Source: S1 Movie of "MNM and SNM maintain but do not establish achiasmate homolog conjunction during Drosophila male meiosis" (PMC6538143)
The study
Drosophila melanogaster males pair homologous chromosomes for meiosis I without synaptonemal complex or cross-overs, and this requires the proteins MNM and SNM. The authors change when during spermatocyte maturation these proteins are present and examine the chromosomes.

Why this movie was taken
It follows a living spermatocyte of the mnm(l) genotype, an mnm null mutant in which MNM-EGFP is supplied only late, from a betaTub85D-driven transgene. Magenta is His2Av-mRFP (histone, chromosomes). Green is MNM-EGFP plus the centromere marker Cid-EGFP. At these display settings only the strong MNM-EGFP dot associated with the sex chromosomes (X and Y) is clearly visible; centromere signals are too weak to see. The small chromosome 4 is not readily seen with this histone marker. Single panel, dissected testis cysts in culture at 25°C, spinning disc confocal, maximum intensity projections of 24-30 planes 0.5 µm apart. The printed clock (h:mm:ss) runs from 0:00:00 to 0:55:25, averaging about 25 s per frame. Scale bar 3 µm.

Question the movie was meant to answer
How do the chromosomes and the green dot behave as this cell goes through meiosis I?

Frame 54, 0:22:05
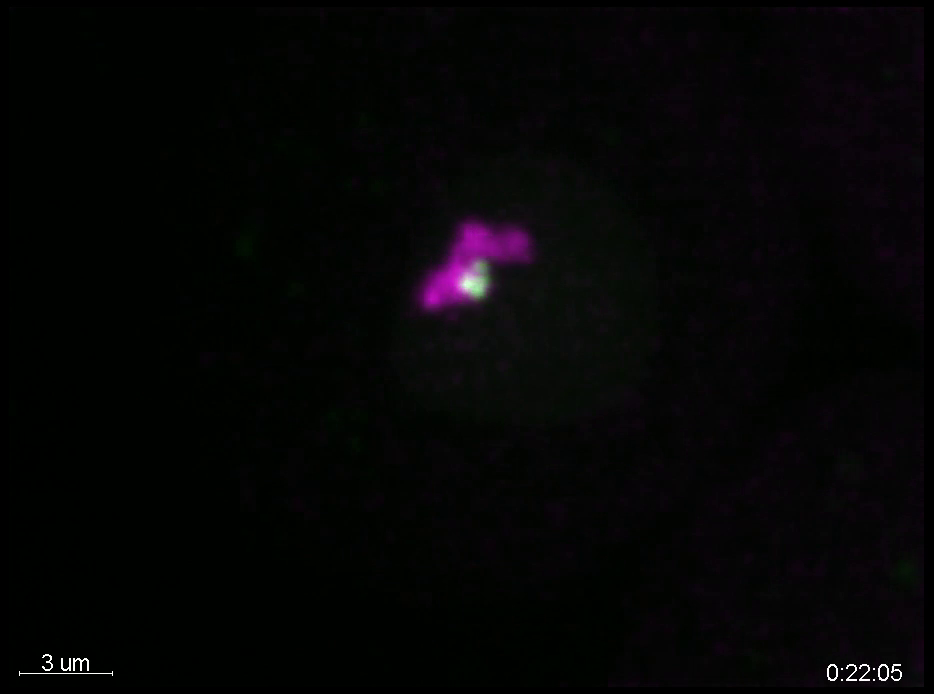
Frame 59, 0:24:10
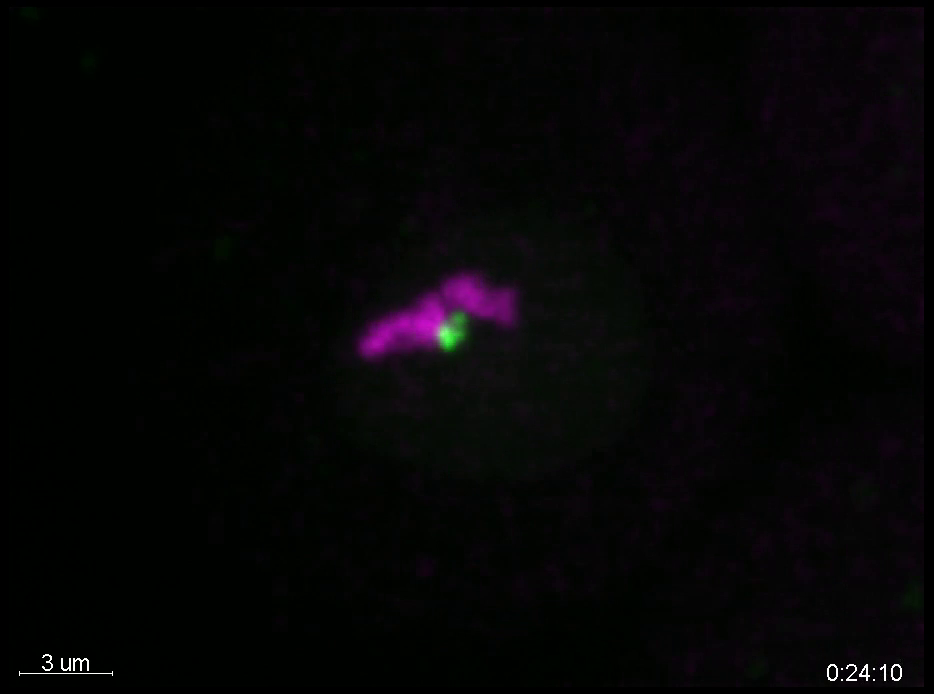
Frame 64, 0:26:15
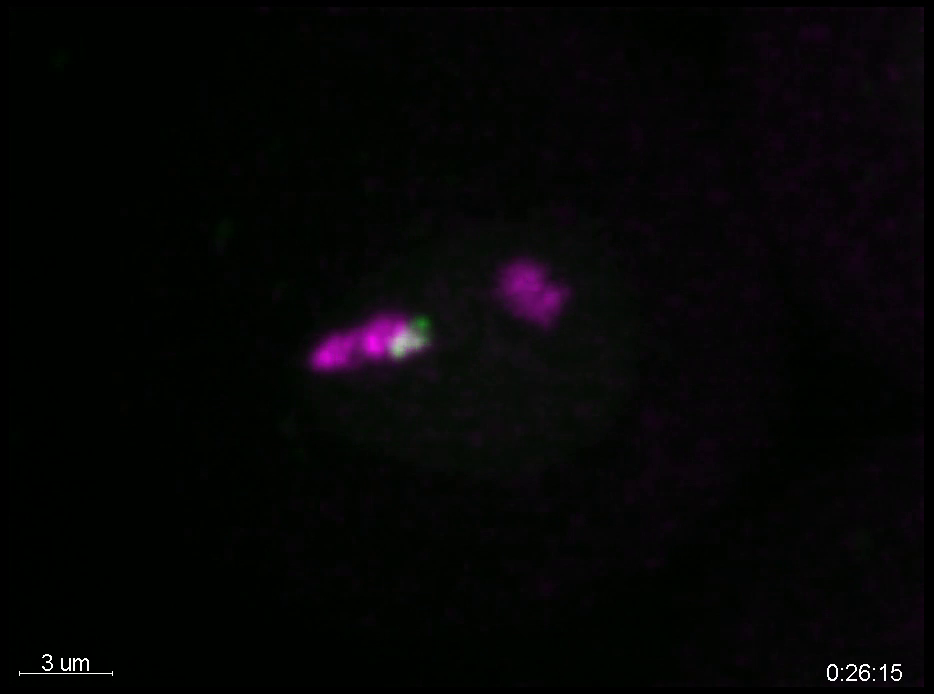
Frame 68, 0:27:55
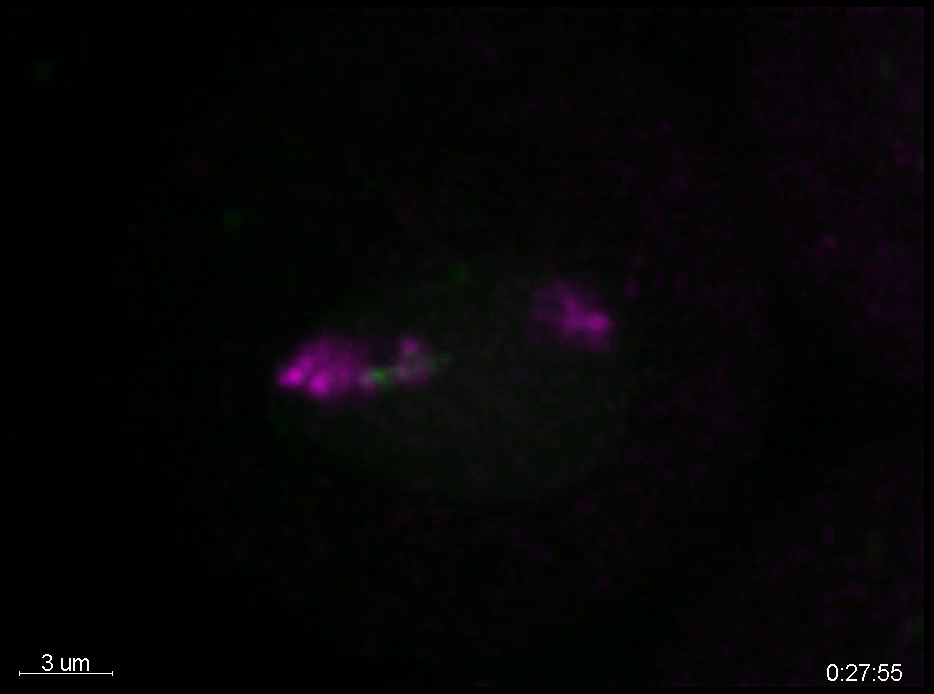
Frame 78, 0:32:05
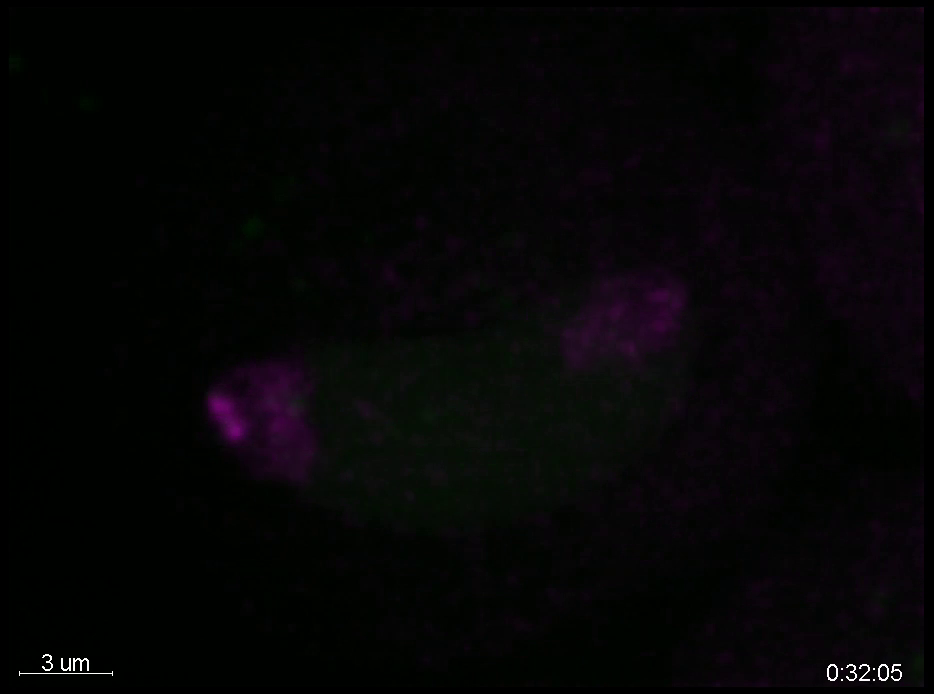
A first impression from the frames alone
Sex chromatin first goes toward one pole, stalls, then reverses to the other pole as its link yields. Seen: at 25:00 the MNM-EGFP lies in the gap between the groups. By 26:15-26:40 it has moved with the larger group, past the midpoint between the two groups. By 27:55-28:20 a small chromatin piece hangs nearly still behind that group, joined to it by MNM. By 30:00 the piece is clearly on the other half, and it then merges with the opposite group. Inference: one sex chromosome may have been towed toward its partner's pole by an unreleased X-Y link, then pulled back by its own kinetochore once the link gave way. This would make MNM-marked rDNA a load-bearing tether for roughly 2-3 min after the autosomes part. The piece is only distinguishable from 27:55, so the early reversal is judged from MNM and not from the piece itself. Late capture of an initially unattached chromosome is an alternative.

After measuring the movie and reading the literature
Tethered sex chromosome lags, then crosses to its pole
In two of two filmed fly sperm-precursor cells the still-joined X and Y stretch their green-marked link and one lags before travelling to its own pole; in only one of the two did the pair first seem to shift about a micrometre the wrong way, and that shift is no larger than its earlier wandering.

The tests that would show towing cannot be run on these files: cutting the strand, tracking X and Y centromeres in this cell in 3D, and a control without excess MNM. The one test that could be run, repetition in the other movie, went against the backward leg.

Fly spermatocytes hold X and Y together at rDNA with a protein link containing MNM. This cell makes MNM only late and, by the authors' account, too much. The first reader saw MNM go one way in anaphase and a piece of sex chromatin then go the other.

What is seen in S1: the autosomal groups separate at 24:35-25:00. By 26:40 the MNM median has moved from -1.06 to -2.14 µm from the spindle-envelope midpoint, and the rear chromatin margin about 0.7 µm the same way. At 27:55-28:20 a piece hangs at -1.3 µm on a green strand. The strand is broken at 28:45, and the piece crosses the midpoint at about 1.6 µm/min to reach +2.0 µm by 30:50.

Against a directed tow: before anaphase MNM had wandered 1.5 µm along the same axis, and further left, though over 20 frames and not 4. The turn begins at 26:15-26:40, with the strand intact but fading; only the sustained run starts at the break. The piece is not resolved before 27:55.

In S2, with marked centromeres, the sex centromeres face opposite poles, which disfavours late capture. The lagging one holds its distance from the lower centromeres (6.4-6.8 µm, f44-48) while its partner advances and MNM stretches, then closes in as MNM divides. So stretch, stall and release are 2 of 2 cells. The backward leg is 1 of 2: S2 has 0.2 µm after its last metaphase frame, less than its own wander.

The best account is a late-released X-Y link. That such a link can bear load is supported by separase-resistant UNO, which leaves XY at the equator while autosomes part. Neither movie shows that MNM itself carries the load.

The source paper already states the MNM stretching and slight XY lag for this movie, and Fig 4E prints positions on both sides of the equator. An earlier paper notes XY lag in meiosis I. Only the possible wrong-way shift and the timing of the final run are additional. That is a small refinement of a reported effect, for these two cells of one genotype; the 15 cells the authors imaged could settle it.

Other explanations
1. No towing: the trailing chromosome merely stalls, and the early shift is continued wander of the off-centre bivalent, arm recoil or tilt. For: wander before anaphase is as large; S2 stalls only; projection. Against: in S1 the shift is fast (4 frames), follows a steady rightward approach from f40 to f60, and appears in MNM, rear edge and rear peak. About 50%.
2. Late capture of an unattached chromosome. For: no centromeres in S1. Against: stable plate, strand drawn out at both ends, remnants on both sides, both sex centromeres oriented in S2. About 7%.
3. Whole-cell drift or rotation. Against in S1: three axes, two references, small envelope drift. In S2 it does explain most of the apparent backward motion in the picture. About 5% for S1.
4. Piece is an autosome or chromosome 4. Against: it carries the MNM strand; chromosome 4 is not readily seen with histone. About 5%.
5. MNM only marks a stretched rDNA thread that bears the load. Not excluded.

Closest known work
Nearest: PMC6538143 (source; passages opened): same cell; MNM stretching and XY lag are stated. Left as new: a possible about 1 µm wrong-way shift before the crossing (1 of 2 cells), and that the sustained run starts when the strand parts (2 of 2).
PMC5957430 (passages opened): kinetochore tracking in fly spermatocytes; Methods say XY separation in MI 'lagged somewhat behind'. Same: XY lag. Differs: no link marker or backward leg in the passages read.
PMC7529252 (passages opened): UNO-nc in uno+ cells; autosomes separate after slight delay, XY never does. Same: XY link outlasts autosomal ones. Differs: permanent block.
PMC9767379 (passages opened): UNO cleavage is sufficient to release conjunction.
PMC7405647 (passages opened): crane-fly elastic tethers pull arm fragments backward across the equator; tether is telomeric.
PMC7101234 (abstract only): lagging unpaired X in C. elegans males resolved by tug of war; no homolog link.

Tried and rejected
Envelope midpoint as reference in S2: depended on threshold; centromere references used instead. Background phase correlation for drift: inconsistent windows. Late MNM centroid (after f71) discarded because a remnant on one side dominates. Picture-frame backward motion of the S2 lagging centromere (360 to 325 px, f44-49) rejected as mainly drift: the lowest autosomal centromere moved likewise (621 to 577 px). Histone intensity to count chromosomes per group rejected: signal spreads and falls. My earlier claim that the turn falls within 1-2 frames of the break is withdrawn: the rear peak and MNM turn at f64-65, the break is at f70. Went against my reading: 1.5 µm metaphase wander in S1 and in S2, and no clear backward leg in S2.

